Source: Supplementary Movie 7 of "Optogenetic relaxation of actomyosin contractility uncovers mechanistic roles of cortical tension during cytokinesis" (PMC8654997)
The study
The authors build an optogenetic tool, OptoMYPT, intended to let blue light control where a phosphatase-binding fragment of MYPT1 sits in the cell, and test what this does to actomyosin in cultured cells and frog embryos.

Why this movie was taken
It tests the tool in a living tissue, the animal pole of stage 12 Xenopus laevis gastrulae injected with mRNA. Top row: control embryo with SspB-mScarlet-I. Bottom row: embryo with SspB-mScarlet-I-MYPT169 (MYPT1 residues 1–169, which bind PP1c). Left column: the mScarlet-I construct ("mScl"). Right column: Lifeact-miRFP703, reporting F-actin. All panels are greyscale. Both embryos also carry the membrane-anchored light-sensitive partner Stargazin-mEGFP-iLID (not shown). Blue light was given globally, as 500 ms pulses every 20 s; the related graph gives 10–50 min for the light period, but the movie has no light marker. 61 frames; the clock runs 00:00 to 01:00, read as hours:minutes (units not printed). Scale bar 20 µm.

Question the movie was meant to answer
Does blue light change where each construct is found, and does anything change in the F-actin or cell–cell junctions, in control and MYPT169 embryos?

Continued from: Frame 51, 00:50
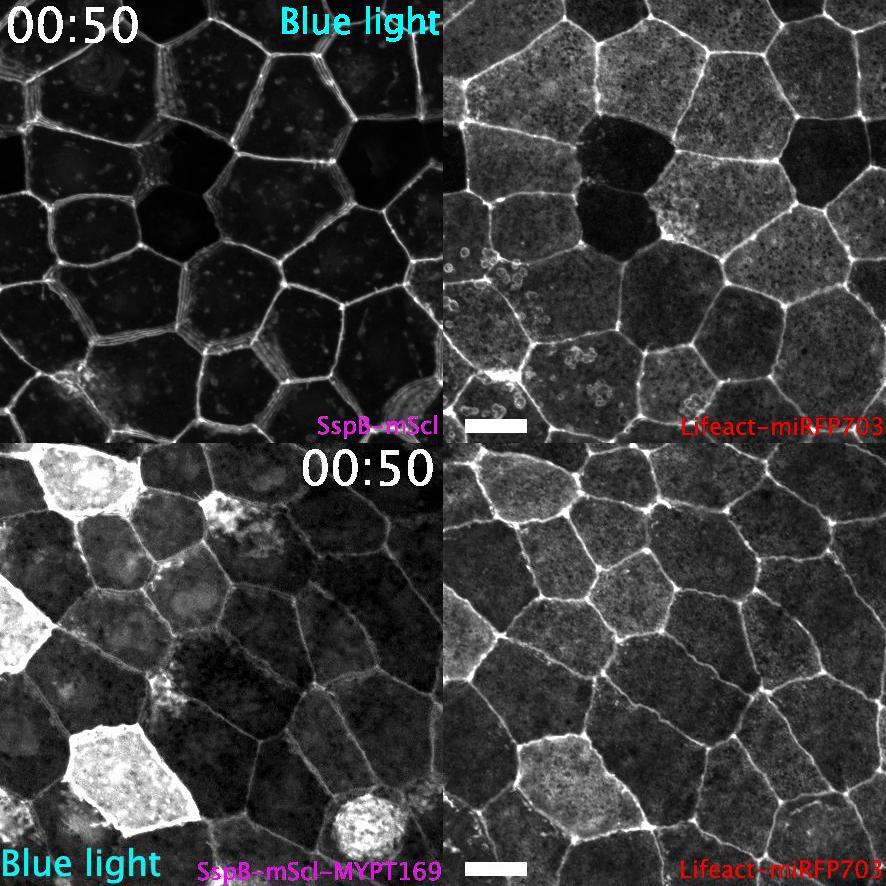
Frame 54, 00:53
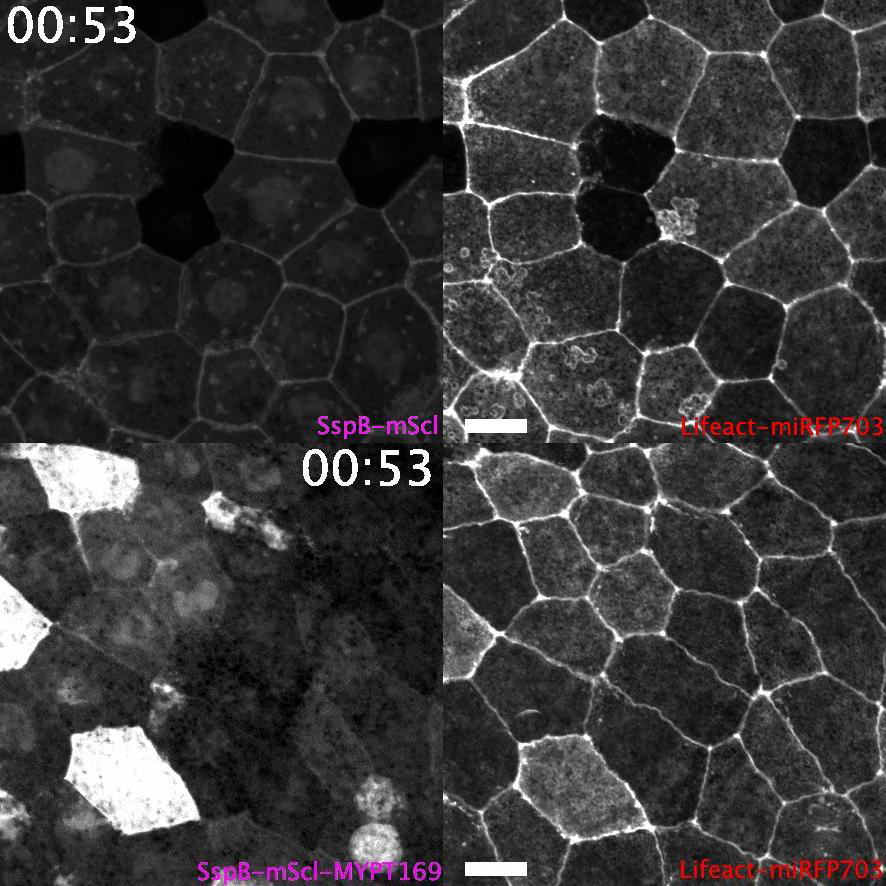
Blue light is now off, and both constructs are leaving the plasma membrane as iLID returns to its dark state. The label is gone at 00:51, when both have already lost more than half of their extra border signal, and both are near or approaching baseline contrast by 00:53. SspB-mScarlet-I reappears in nuclei from 00:52. Release is thus quick in both embryos and nuclear re-entry slower. The highest expressers' interiors brighten back toward saturation at once, so much of the cytoplasmic clearing was reversible redistribution, although less of the field saturates than before light, leaving room for some bleaching.

Lifeact junctions do not follow: MYPT169 borders are as wavy as under light, so no recovery of tension is visible yet. Control actin rings persist, now clustering tightly beside an unlabelled cell.

The MYPT169-rich sphere elongates and pinches at 00:52 and becomes two round bodies by 00:53. Lifeact gathers across its waist at 00:52 and shrinks to a narrow bar between the two bodies at 00:53, as a contractile ring would. It is probably a deep cell that rounded for mitosis, now completing cytokinesis. Its furrowing follows light-off, but one cell cannot show that released PP1c permitted it.

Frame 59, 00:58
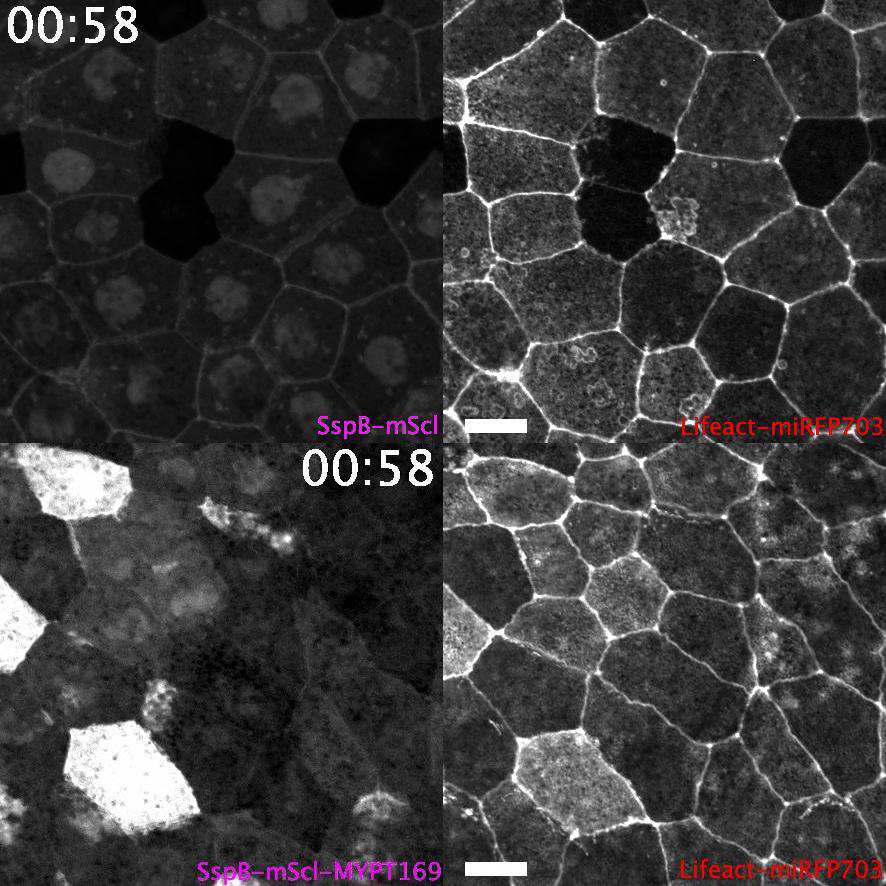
Dark-state release is now running to completion in the control cells: SspB-mScarlet-I flows back into the nuclei, which approach their pre-light contrast over the cytoplasm by about 00:56, while the borders settle at their faint baseline outline. Refilling takes minutes, as draining did, supporting nuclear-pore transit as the slow step in both directions.

The MYPT169 cells rebuild medial F-actin at 00:57, and at 00:58 several neighbours with little visible MYPT169 gain bright, blotchy Lifeact patches. With the phosphatase released, myosin reactivation might promote cortical contractility and actin assembly. However, similar patches appeared at baseline, no clear apical constriction follows, and blurring MYPT169 nuclei suggest a partial focal shift. Control Lifeact instead dips to its lowest at 00:57. Long MYPT169 borders still undulate, no less than under light, so tension has not visibly recovered, and neighbours are preserved.

The presumed daughter cells lose their paired round outlines. The Lifeact bar between them shrinks to a spot by 00:54 and fades, while an actin-rich arc lines the top of one daughter, which becomes a dome-shaped cap by 00:58. The other dims away, so they may be flattening or sinking.

Some control actin rings disappear while other clusters persist.

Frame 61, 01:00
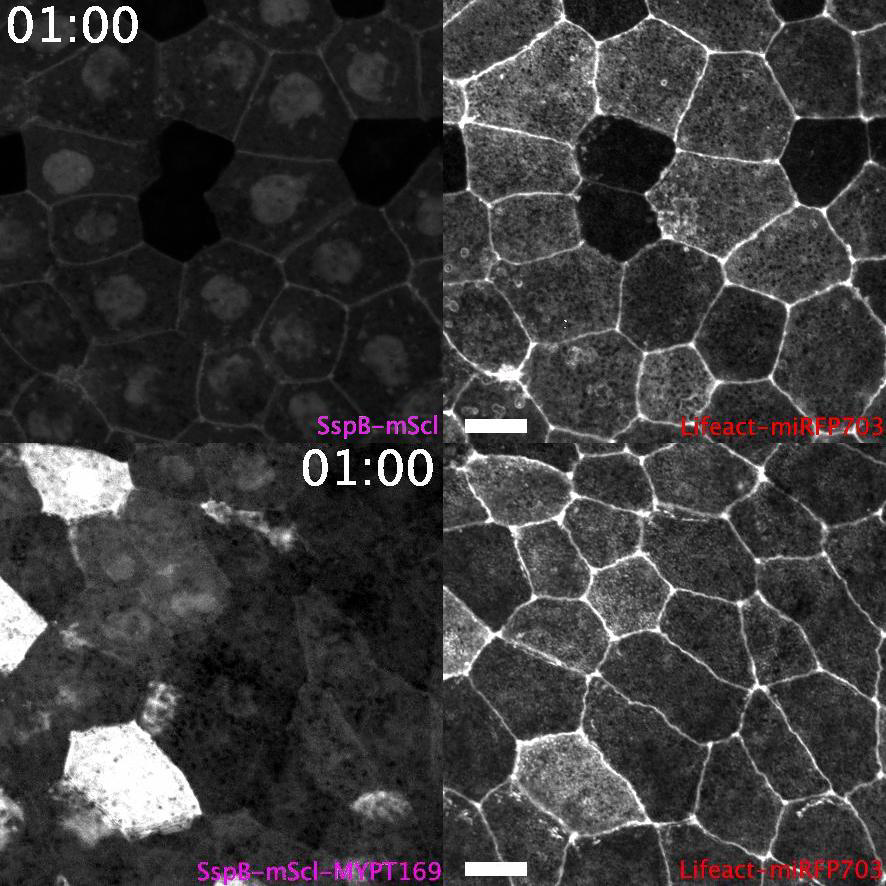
The MYPT169 cells have already dismantled the bright medial F-actin patches seen at 00:58. Lifeact there is much weaker at 00:59 and nearly even by 01:00. A lifetime of only a minute or two matches the baseline patches, so a recurring cortical burst now looks likelier than myosin reactivation. Their junctions keep strong Lifeact and every neighbour. Many borders look fairly straight, but the long ones between the elongated cells undulate about as much as they did under light, nine minutes after release, so tension has probably not recovered, or those borders have kept excess length. The steadily shrinking short border is down to about 2 µm, so five cells nearly meet at one point without having exchanged neighbours.

In the control, SspB-mScarlet-I changes little now, its nuclei having regained their pre-light contrast. Control Lifeact recovers from its dip, medially and at junctions, while the actin ring clusters lose definition, the one beside the unlabelled cell blurring into a patch. The vesicles may be losing their actin coats or leaving focus.

Overall, light moved both constructs quickly and reversibly, whereas MYPT169's junctional effect was modest, late and not clearly reversed by the end.

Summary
In this epithelium, myosin II tenses actin-rich junctions and PP1c, bound to MYPT1, relaxes it. Blue light should recruit SspB fusions to membrane iLID. From 00:00 to 00:10 both sheets were intact, with SspB-mScarlet-I mainly nuclear and cytoplasmic and MYPT169 uneven, without clear borders in dim cells. At 00:11, the first frame labelled for light, both constructs marked cell borders. Control nuclei drained by 00:19, probably limited by nuclear export, whereas bright MYPT169 cells cleared more slowly and incompletely. A few long MYPT169 borders undulated more by 00:26, but the sheet became wavier than the control only from about 00:39, while neighbours stayed joined. This could reflect lower line tension, from PP1c dephosphorylating myosin, with adhesion intact. Lifeact in the MYPT169 sheet rose around 00:03, 00:26 and 00:37–00:44, medially and at junctions, then fell each time, so it did not track recruitment. At 00:51 the light was off and both constructs had already lost more than half of their extra border signal. SspB refilled nuclei over about five minutes, but MYPT169 borders were still wavy at 01:00.

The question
The movie answers the localization part clearly. Both constructs move to borders at 00:11, stay there through 00:50 and leave within a few minutes of light-off; saturation obscures this only in the brightest MYPT169 cells. It answers the junction part partly. Border deviation from a smooth arc rises from about 0.09 to 0.15 µm in the MYPT169 sheet by 00:39–00:50, against 0.08 to 0.10 µm in the control, and does not clearly recover by 01:00. The effect is largest in long borders between dim cells, not where MYPT169 is most abundant. Junctional F-actin is not lost, and Lifeact fluctuations, seen in both embryos and possibly affected by focus, show no specific response. With one embryo per condition and no myosin readout, lower tension remains an inference, since wavy junctions in this tissue can mean uniform low or unbalanced high tension (PMC6424563). The authors' own ablation experiments (Supplementary Movie 8) address this, and they report slower junction recoil under OptoMYPT.

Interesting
1. Control cells form Lifeact rings about 3–4 µm across, in clusters across several neighbours by 00:50. In at least two cells, at 00:02 and 00:11, a round area dark for Lifeact first fills with small spots. The first cell then draws a scalloped actin line around them (00:22) and shows rings by 00:31. They may be actin-coated vesicles, or actin around an overlying or engulfed object (moderate confidence). The first case precedes light. Imaging a cargo or membrane marker, with and without light, would separate secretion from uptake.

2. A MYPT169-rich body, probably a deep cell, rounds by 00:41, pinches at 00:52 with Lifeact across its waist, and is two bodies by 00:53. Division is very likely; a link to PP1c release at light-off is speculative. A histone marker and varied light timing across many divisions would test this link.

3. The control cell's border with an unlabelled neighbour becomes scalloped beside its ring cluster (00:31 to 01:00). Vesicle activity might add membrane or locally lower tension, so waviness need not mean PP1c (low confidence). Tracking ring density against border waviness, plus ablation, would test this.

4. One short MYPT169-sheet border shrinks steadily from about 10 to 2 µm, starting before light and continuing through it. Light and PP1c recruitment therefore neither started nor stopped it (moderate confidence). Comparing many shrinking borders with and without light would show whether recruitment slows them.

